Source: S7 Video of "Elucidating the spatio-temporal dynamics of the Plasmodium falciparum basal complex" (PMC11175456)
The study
The authors use expansion and live-cell microscopy to study the basal complex, a ring structure at the leading edge of the inner membrane complex (IMC), while Plasmodium falciparum schizonts inside human red blood cells divide into daughter cells (merozoites). They also test genetic and chemical perturbations.

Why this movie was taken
It is the vehicle (DMSO) control for a film of parasites given 1 µM jasplakinolide, which blocks actin depolymerisation. DMSO was added before imaging (4 h in the caption, immediately or 2 h before in the main text) and kept in the medium. Green is PfCINCH-mNeonGreen, a basal complex protein; magenta is PfIMC1c-mCherry, an IMC protein; overlap looks pale or white. Single merged panel, a 3D rendering of Airyscan z-stacks taken every 20 min, shown at 0.5 s per time point. The caption says 13 h; the printed clock runs from 00:00 to about 14:06 (apparently hours:minutes). Several parasites may be in view. Scale bar 1 µm.

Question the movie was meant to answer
How do the basal complex and the IMC look and change over time in schizonts given only the vehicle?

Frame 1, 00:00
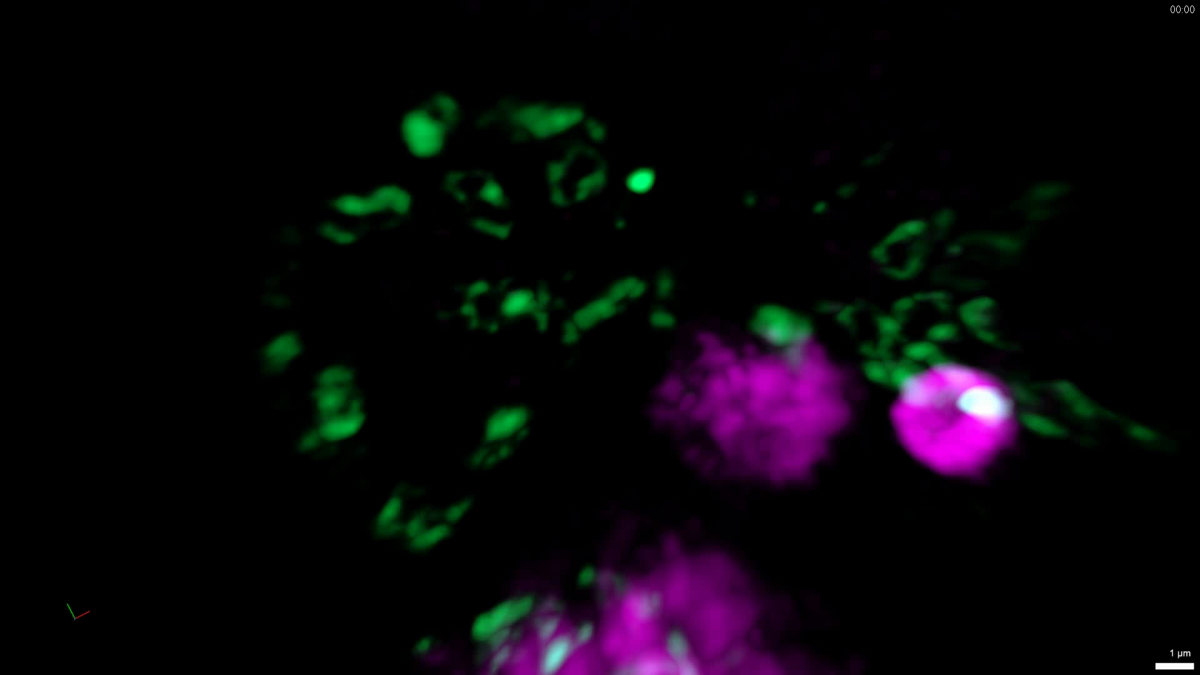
Each Plasmodium schizont is preparing to divide its shared cytoplasm into many merozoites at once. Every daughter builds an inner membrane complex (IMC), flattened sacs on an alveolin scaffold that includes IMC1c, from its apical end backward. The basal complex, marked here by CINCH, rides the IMC's leading edge. In earlier work, this ring starts small, widens as it passes the daughter's middle, then narrows at the base, where the daughter separates from the residual body. The paired experiment asks whether blocking actin depolymerisation disturbs this; these vehicle-treated parasites provide the normal course.

The largest parasite appears to be in mid-segmentation: about a dozen CINCH assemblies are spread around it, several as open loops roughly 1–1.5 µm across their outer edges and others as bars, probably rings seen edge-on. The open loops suggest basal complexes that have widened and have yet to contract. Their patchy outlines could reflect sparse protein or limited resolution. Read with the printed bar, this parasite spans more than 10 µm, wider than a red blood cell, so sizes given here are probably overestimates, useful mainly for comparison.

IMC1c is barely detectable around these rings, yet a body cut by the edge of the field has strong IMC1c with many small CINCH marks, perhaps a parasite further along. IMC1c-mCherry can therefore be seen in this volume, and its scarcity in the main schizont probably reflects stage. Two separate compact bodies also hold IMC1c, one with a dense CINCH focus; a single frame cannot say whether they are parasites or remnants.

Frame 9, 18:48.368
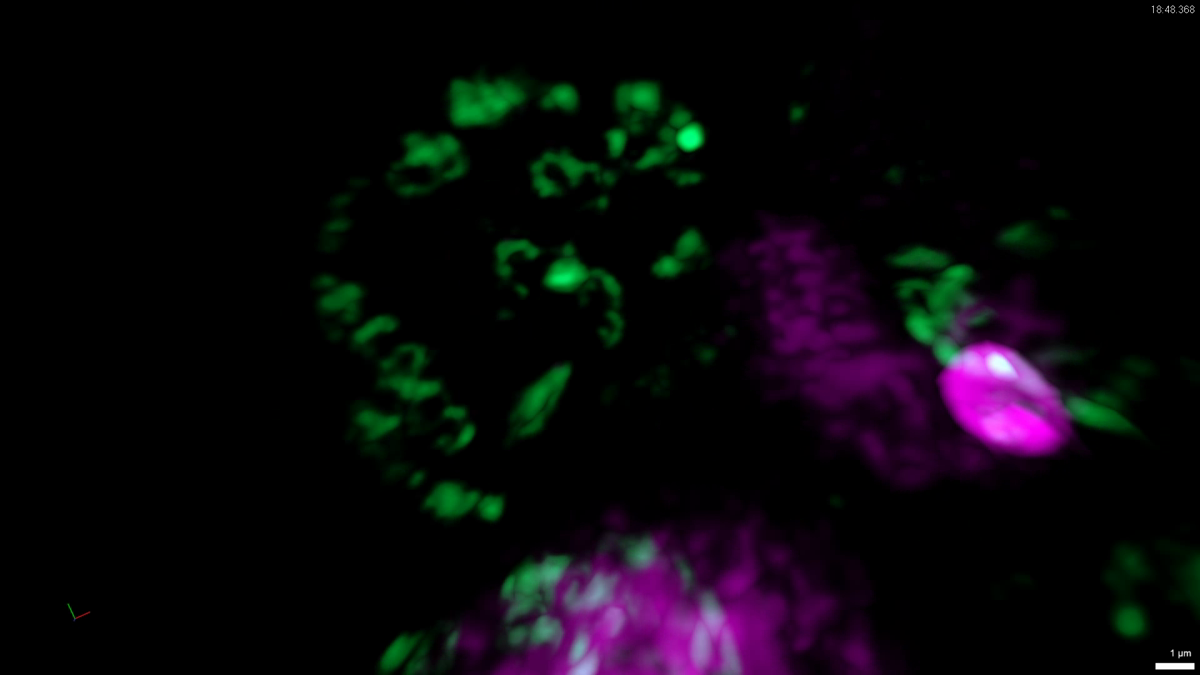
Over about 19 minutes (the clock here seems to read minutes:seconds), the large schizont stays in the expanded-ring phase of segmentation. Its CINCH assemblies still include open loops about 1–1.5 µm across, with no clear shift toward small foci, so the basal complexes have not visibly begun to contract. If each ring is still marking the edge of a growing IMC, this is a slow step relative to one imaging interval. More assemblies now show along the periphery, but the set has also rearranged, and the cell probably turned or shifted. I would therefore not read this as new rings forming or match individual rings between frames.

IMC1c remains barely detectable around those rings. The neighbouring diffuse IMC1c body has become stretched and faint and has lost its CINCH cap, while the compact one looks oval but keeps its CINCH focus. Drift or tumbling, including movement during the z-stack, could explain both; breakdown of the diffuse body is possible, but one time step cannot show it.

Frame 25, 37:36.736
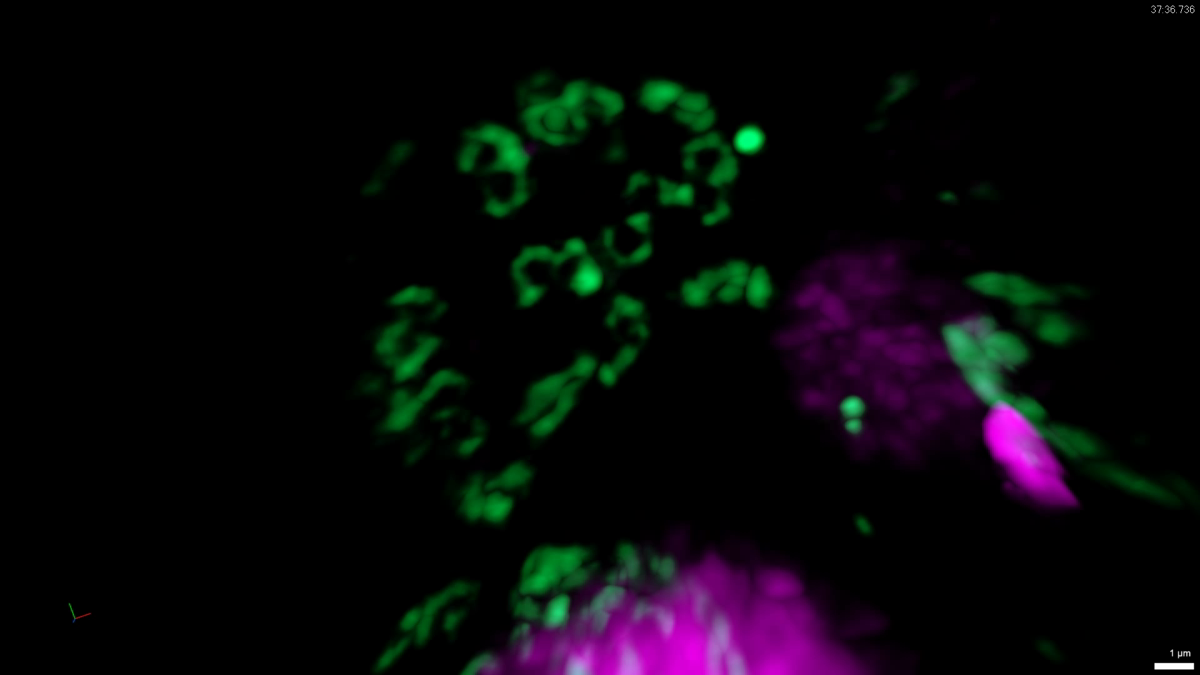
The large schizont is still in the expanded-ring phase, now for at least 38 minutes. Its CINCH rings remain about 1–1.5 µm across, and several now appear as more complete, hollow outlines. That argues against contraction having begun, since closing basal complexes should shrink toward small foci. The clearer outlines could mean that CINCH is more evenly spread around each ring, but the set has again rearranged, so more rings facing the viewer, or less motion during the scan, explains them equally well. IMC1c is still barely detectable here, so IMC extension behind the rings remains unseen.

The faint neighbouring IMC1c body is rounded again, which weakens the earlier suggestion that it was breaking down; tumbling or motion during the scan fits better. Two small CINCH puncta overlap it, but the projection cannot show that they belong to it. The compact IMC1c body now looks narrow and has lost its distinct CINCH focus. Its rapid shape changes suggest a loose, turning object, perhaps a remnant, rather than a parasite progressing through segmentation.

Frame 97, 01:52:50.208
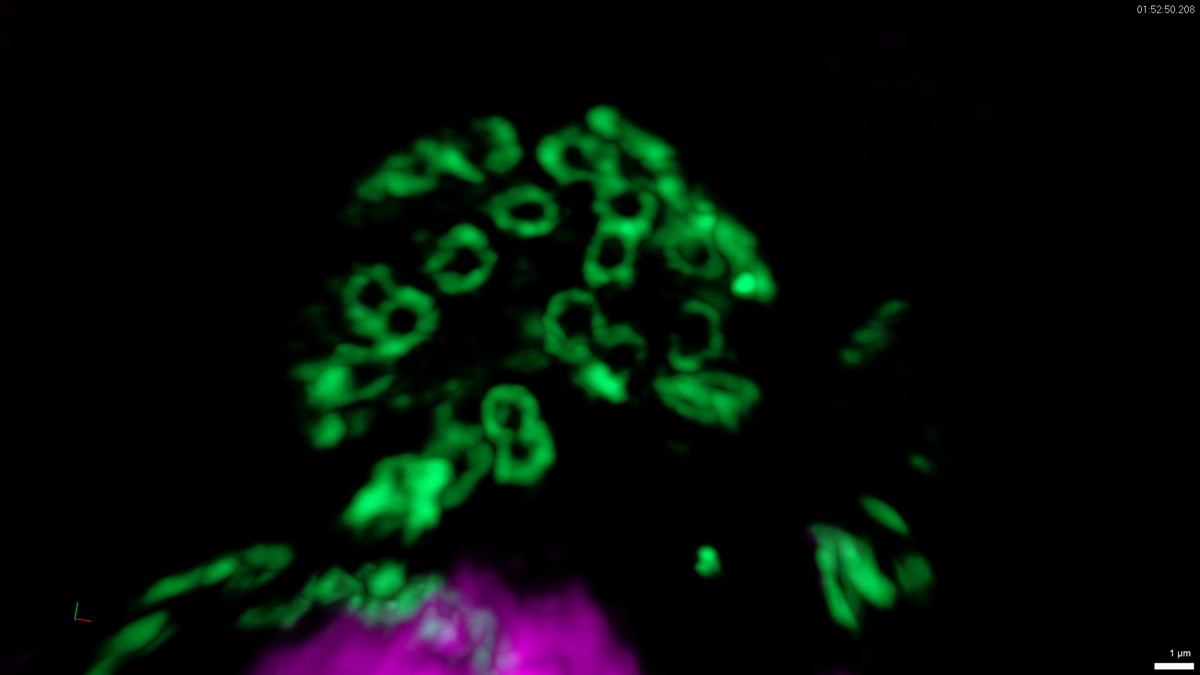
The large schizont's basal complexes are gathering CINCH and slowly widening. Over these 75 minutes CINCH, patchy and broken around many rings earlier, comes to outline smoother, more continuous hoops. Signal within the rings rises by about a fifth, and face-on rings grow by roughly 15 percent measured crest to crest, from about 1.0 to 1.15 µm. Because both changes build over several time points while the viewpoint and magnification barely alter, they probably reflect protein joining a ring that is still expanding, as expected while the IMC edge nears each daughter's widest part. None has closed to a small focus. More rings are also resolved, but this may come from their greater brightness and from the schizont turning, so it need not mean new daughters.

The neighbouring diffuse IMC1c body brightened, then vanished from its place within one interval, while the CINCH punctum over it stayed, so the two probably only overlapped in the projection. The compact IMC1c body also thinned and disappeared, while nearby CINCH structures persist. Drifting out of the volume or breakdown could explain either loss. IMC1c remains nearly absent from the schizont itself.

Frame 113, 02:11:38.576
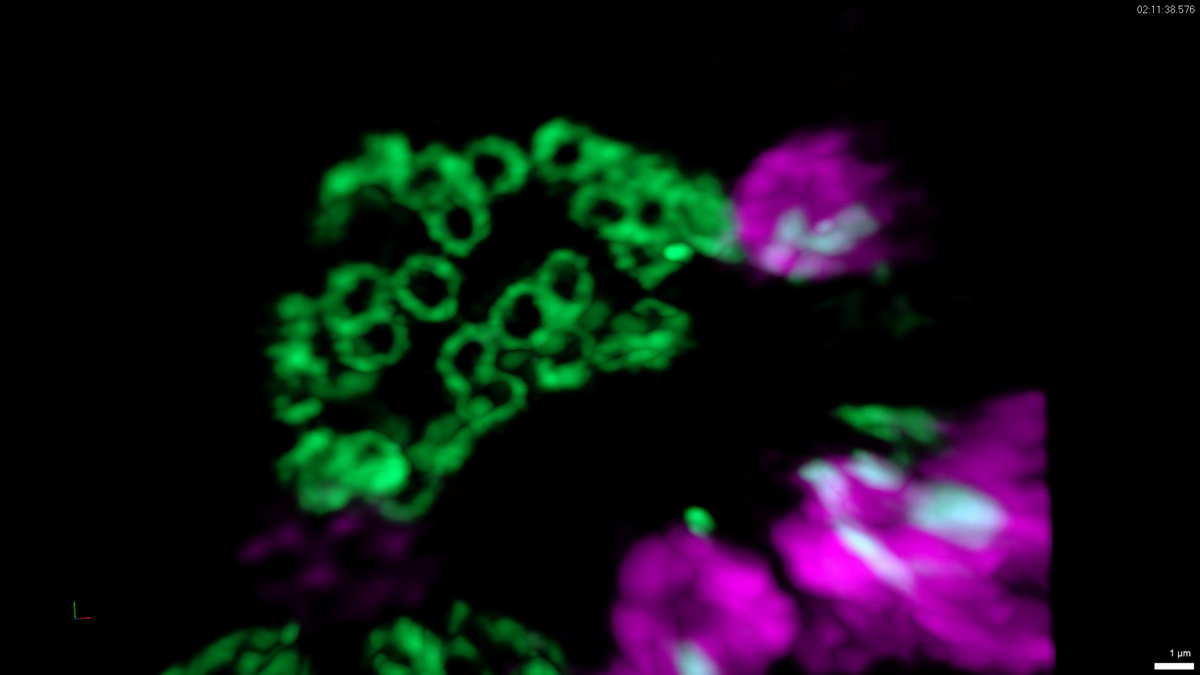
The large schizont's basal complexes stay open and keep gathering CINCH, now past two hours. Most CINCH rings are continuous, hollow hoops about 1.5 µm across their outer edges, and none of those seen face-on has closed to a focus. The even outlines reported last time persist and the rings are slightly brighter, while their width changes little in this single step. This fits late, slow expansion and gives no sign of contraction. More rings are visible and they sit closer together, but the set has rearranged and the rendered viewpoint tilts within this time point, so this need not mean new daughters or tighter packing.

Several large IMC1c bodies appear within one interval, one of them touching the schizont's edge. That is too abrupt for new IMC assembly; whole cells or debris probably moved into the imaged volume. Their overlap with CINCH is unreliable, since one CINCH bar comes to overlap IMC1c through the tilt alone. IMC1c still does not outline IMC growth behind the schizont's rings.

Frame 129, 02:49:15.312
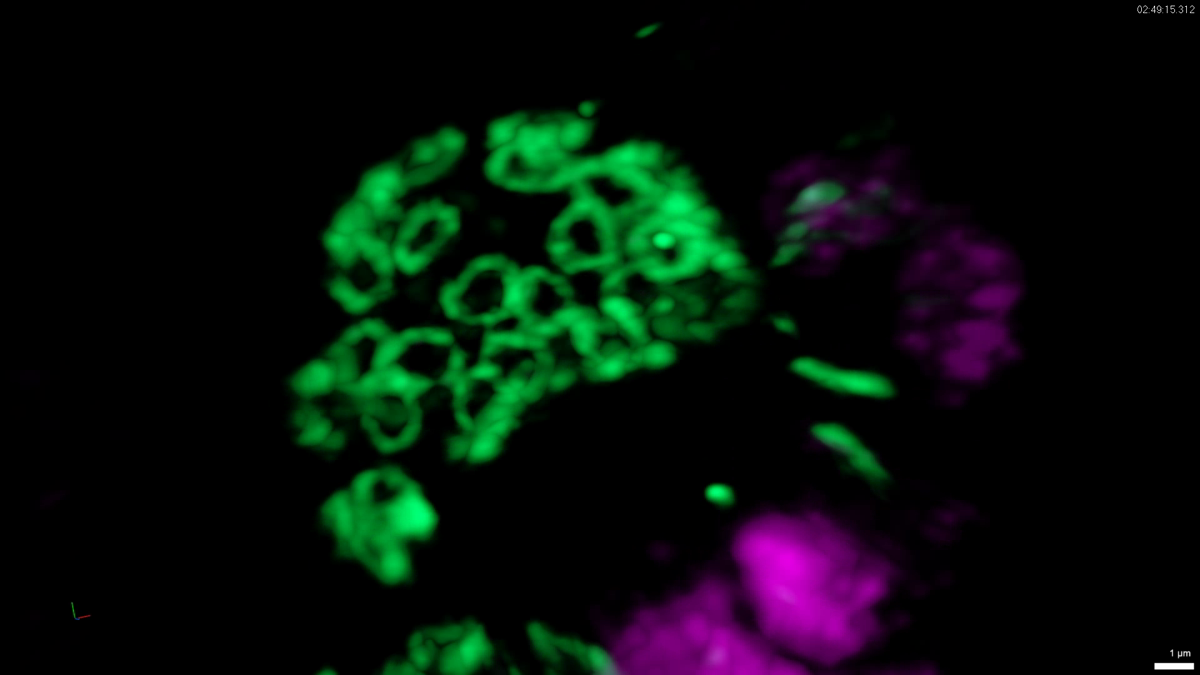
The large schizont's basal complexes are still open and probably still widening slowly, almost three hours in. CINCH forms hollow hoops, most about 1.5 µm across their outer edges, with a few closer to 2 µm and with thicker, brighter outlines. This step alone is small, but it continues a gradual gain: crest to crest, rings now measure about 1.2 µm against 1.0 µm in the first hour, and CINCH within them keeps brightening. That fits rings expanding as the growing IMC reaches the broadest part of each daughter while CINCH is added, although overlap and tilt of neighbouring rings blur single measurements. One cluster of rings now sits slightly apart from the rest, probably because the schizont shifted.

The IMC1c bodies move much more than the parasite. One overlapped the schizont's edge midway through the interval, then appeared separate and fainter. Another moved off two CINCH bars, which stayed close to their positions without IMC1c. The bars are therefore probably basal complexes of another parasite seen edge-on, and the mobile bodies unrelated cells or debris. IMC growth remains unread.

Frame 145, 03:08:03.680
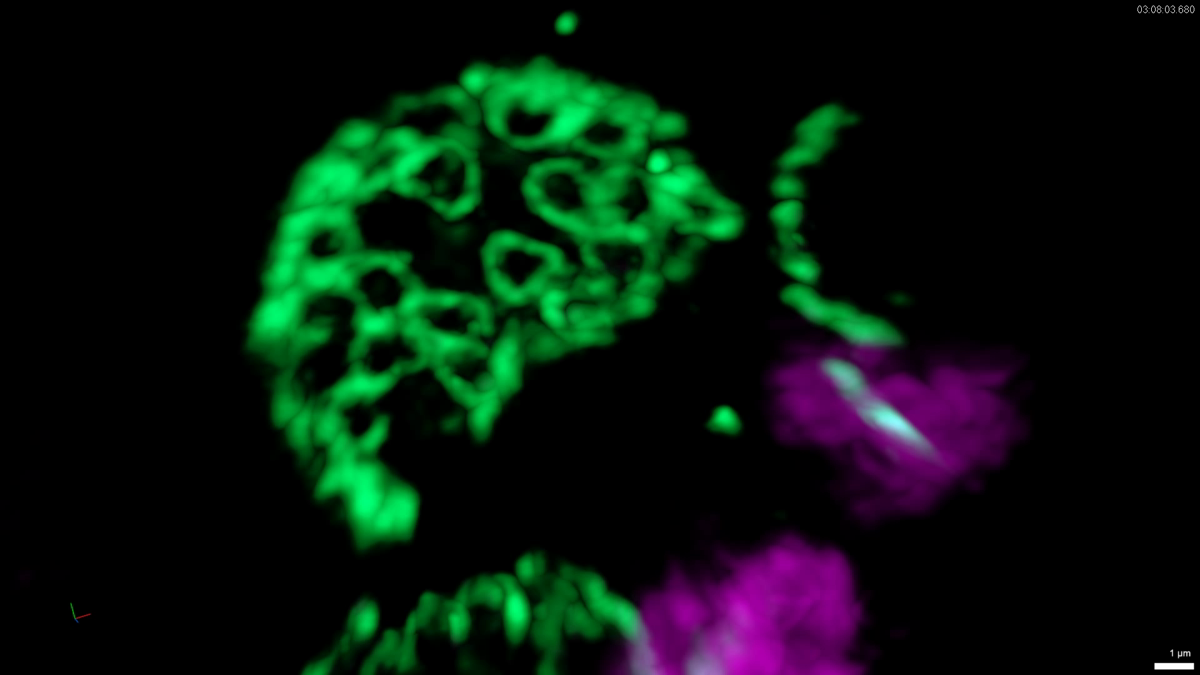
The large schizont is still holding its basal complexes open past three hours, and its daughters now look closely packed. CINCH rings remain hollow and about 1.5–2 µm across, with no shift toward the small foci expected of contraction, and the possible widening noted last time has not clearly progressed. Several rings look more angular and appear to share borders. Neighbouring daughters may be pressing against one another as they fill the schizont, although rings overlapping in projection would look similar. The cluster that sat apart is now continuous with the rest, so it was probably never separating; the change came in one step between time points, suggesting that the schizont moved or turned.

Beside it, a curved row of CINCH bars now extends from the two seen earlier, supporting a second parasite with rings viewed edge-on around its periphery. An IMC1c body overlaps just one bar, fitting a mobile neighbour better than IMC growing behind that ring.

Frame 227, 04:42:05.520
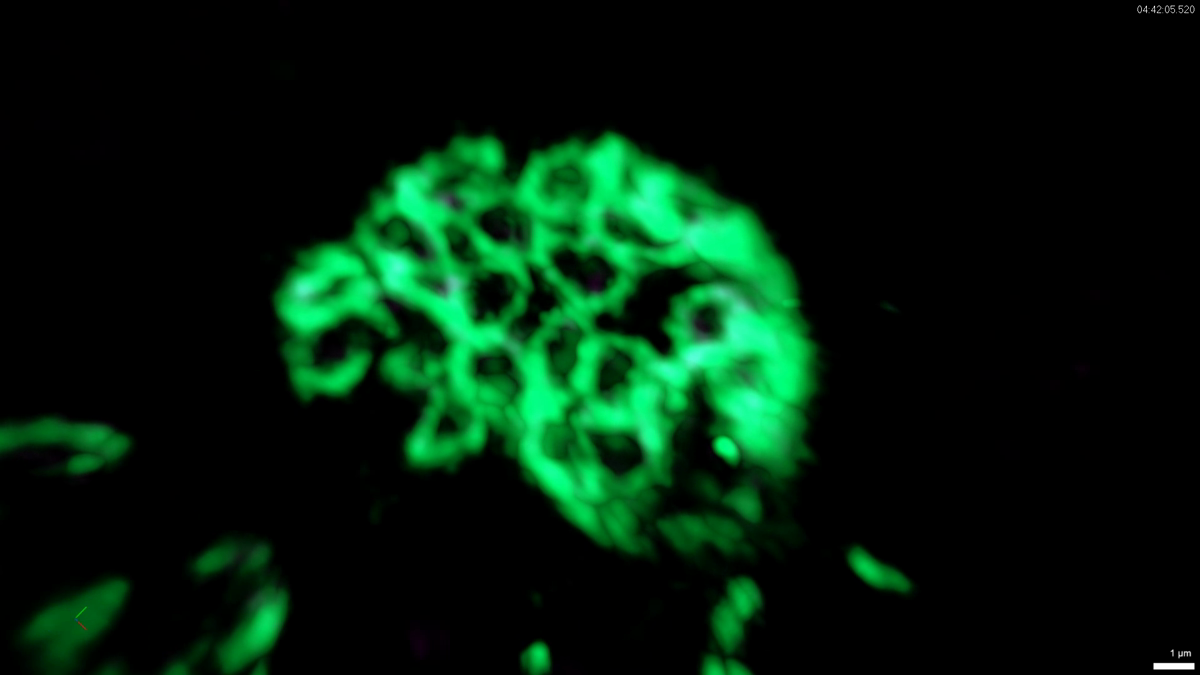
The large schizont still holds its basal complexes open, now for nearly five hours, but its own daughters may be starting to show IMC1c. Faint IMC1c signal appears inside several CINCH hoops and overlaps others along the thick edge, building over the last few time points. It stays with the parasite after the large mobile IMC1c bodies have left the view, so it could be the alveolin scaffold accumulating in the daughters' IMCs. It remains weak, and material behind the schizont could contribute.

CINCH now forms a brighter, tighter mosaic of hoops, still about 1.5–2 µm across. Daughters probably press together as they grow, although the tilting view also stacks rings at the edge. The somewhat thicker walls and smaller openings do not yet establish contraction, because no ring has closed to a focus.

In the neighbouring parasite, one CINCH bar opened into a flattened hoop partway through the interval, strengthening the reading of these bars as edge-on rings.

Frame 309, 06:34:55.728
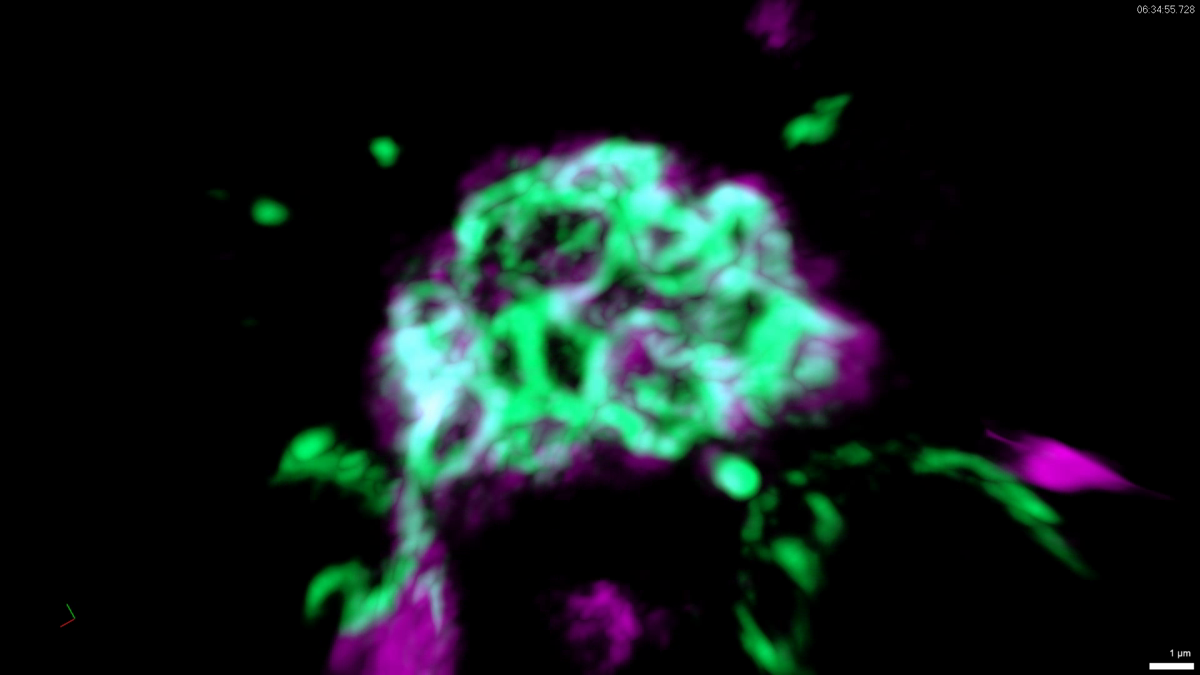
The schizont's daughters now carry clear IMC1c, probably because the alveolin scaffold is building up in their IMCs as segmentation advances. IMC1c rises steadily through all of these two hours: first as puncta and short arcs inside and along the CINCH hoops, then over most rings, with a thin fringe outside them already present by about 06:16. That gradual course is what loading onto the daughters' IMCs should give, and it strengthens the earlier tentative reading; mobile IMC1c bodies also returned nearby but cannot explain a rise spread over the whole schizont. The fringe fits daughters whose apical ends point outward and whose basal complexes lie deeper, so IMC trails outward from each ring.

The tidy CINCH mosaic has given way to crumpled, angular outlines and a few large openings that may combine several rings. Daughters reorienting could do this, but the view swung through a blurred side angle in between, so ring shapes and the smaller projected area of CINCH are not directly comparable. Some rings stay open, and convergence to small foci is not evident. Beside it, the neighbour's CINCH now forms a long arc with a beaded loop at one end, still without IMC1c, supporting a second parasite at an earlier stage.

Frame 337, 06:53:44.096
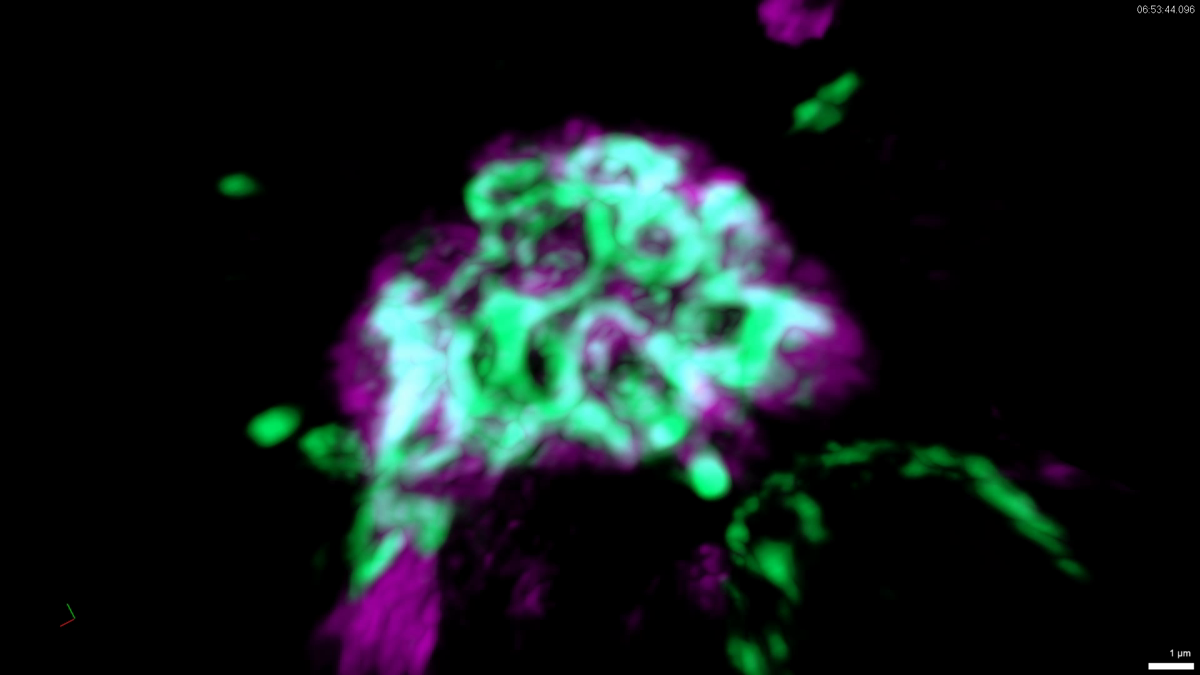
The schizont's daughters keep their IMC1c and are probably adding more, as expected if the alveolin scaffold is extending while the basal complexes remain open. IMC1c over the schizont rises again by about a fifth, and its outer fringe persists and broadens along the top and one flank, even as a mobile IMC1c body nearby almost vanishes. That makes a chance overlap less likely to explain the gain, although a small shift of the schizont could also widen the fringe.

The viewpoint barely changes this time, so ring shapes compare better. One large opening is now bordered by a separate loop, supporting the idea that overlapping rings made the outlines look crumpled. Another opening narrows, but its neighbours stay broad, so this is not yet coordinated contraction. The compact CINCH focus at the edge was already present and need not be a closed ring.

The neighbouring parasite keeps its CINCH arc and the beaded loop at its end with little change and little IMC1c, perhaps because it is at an earlier stage.

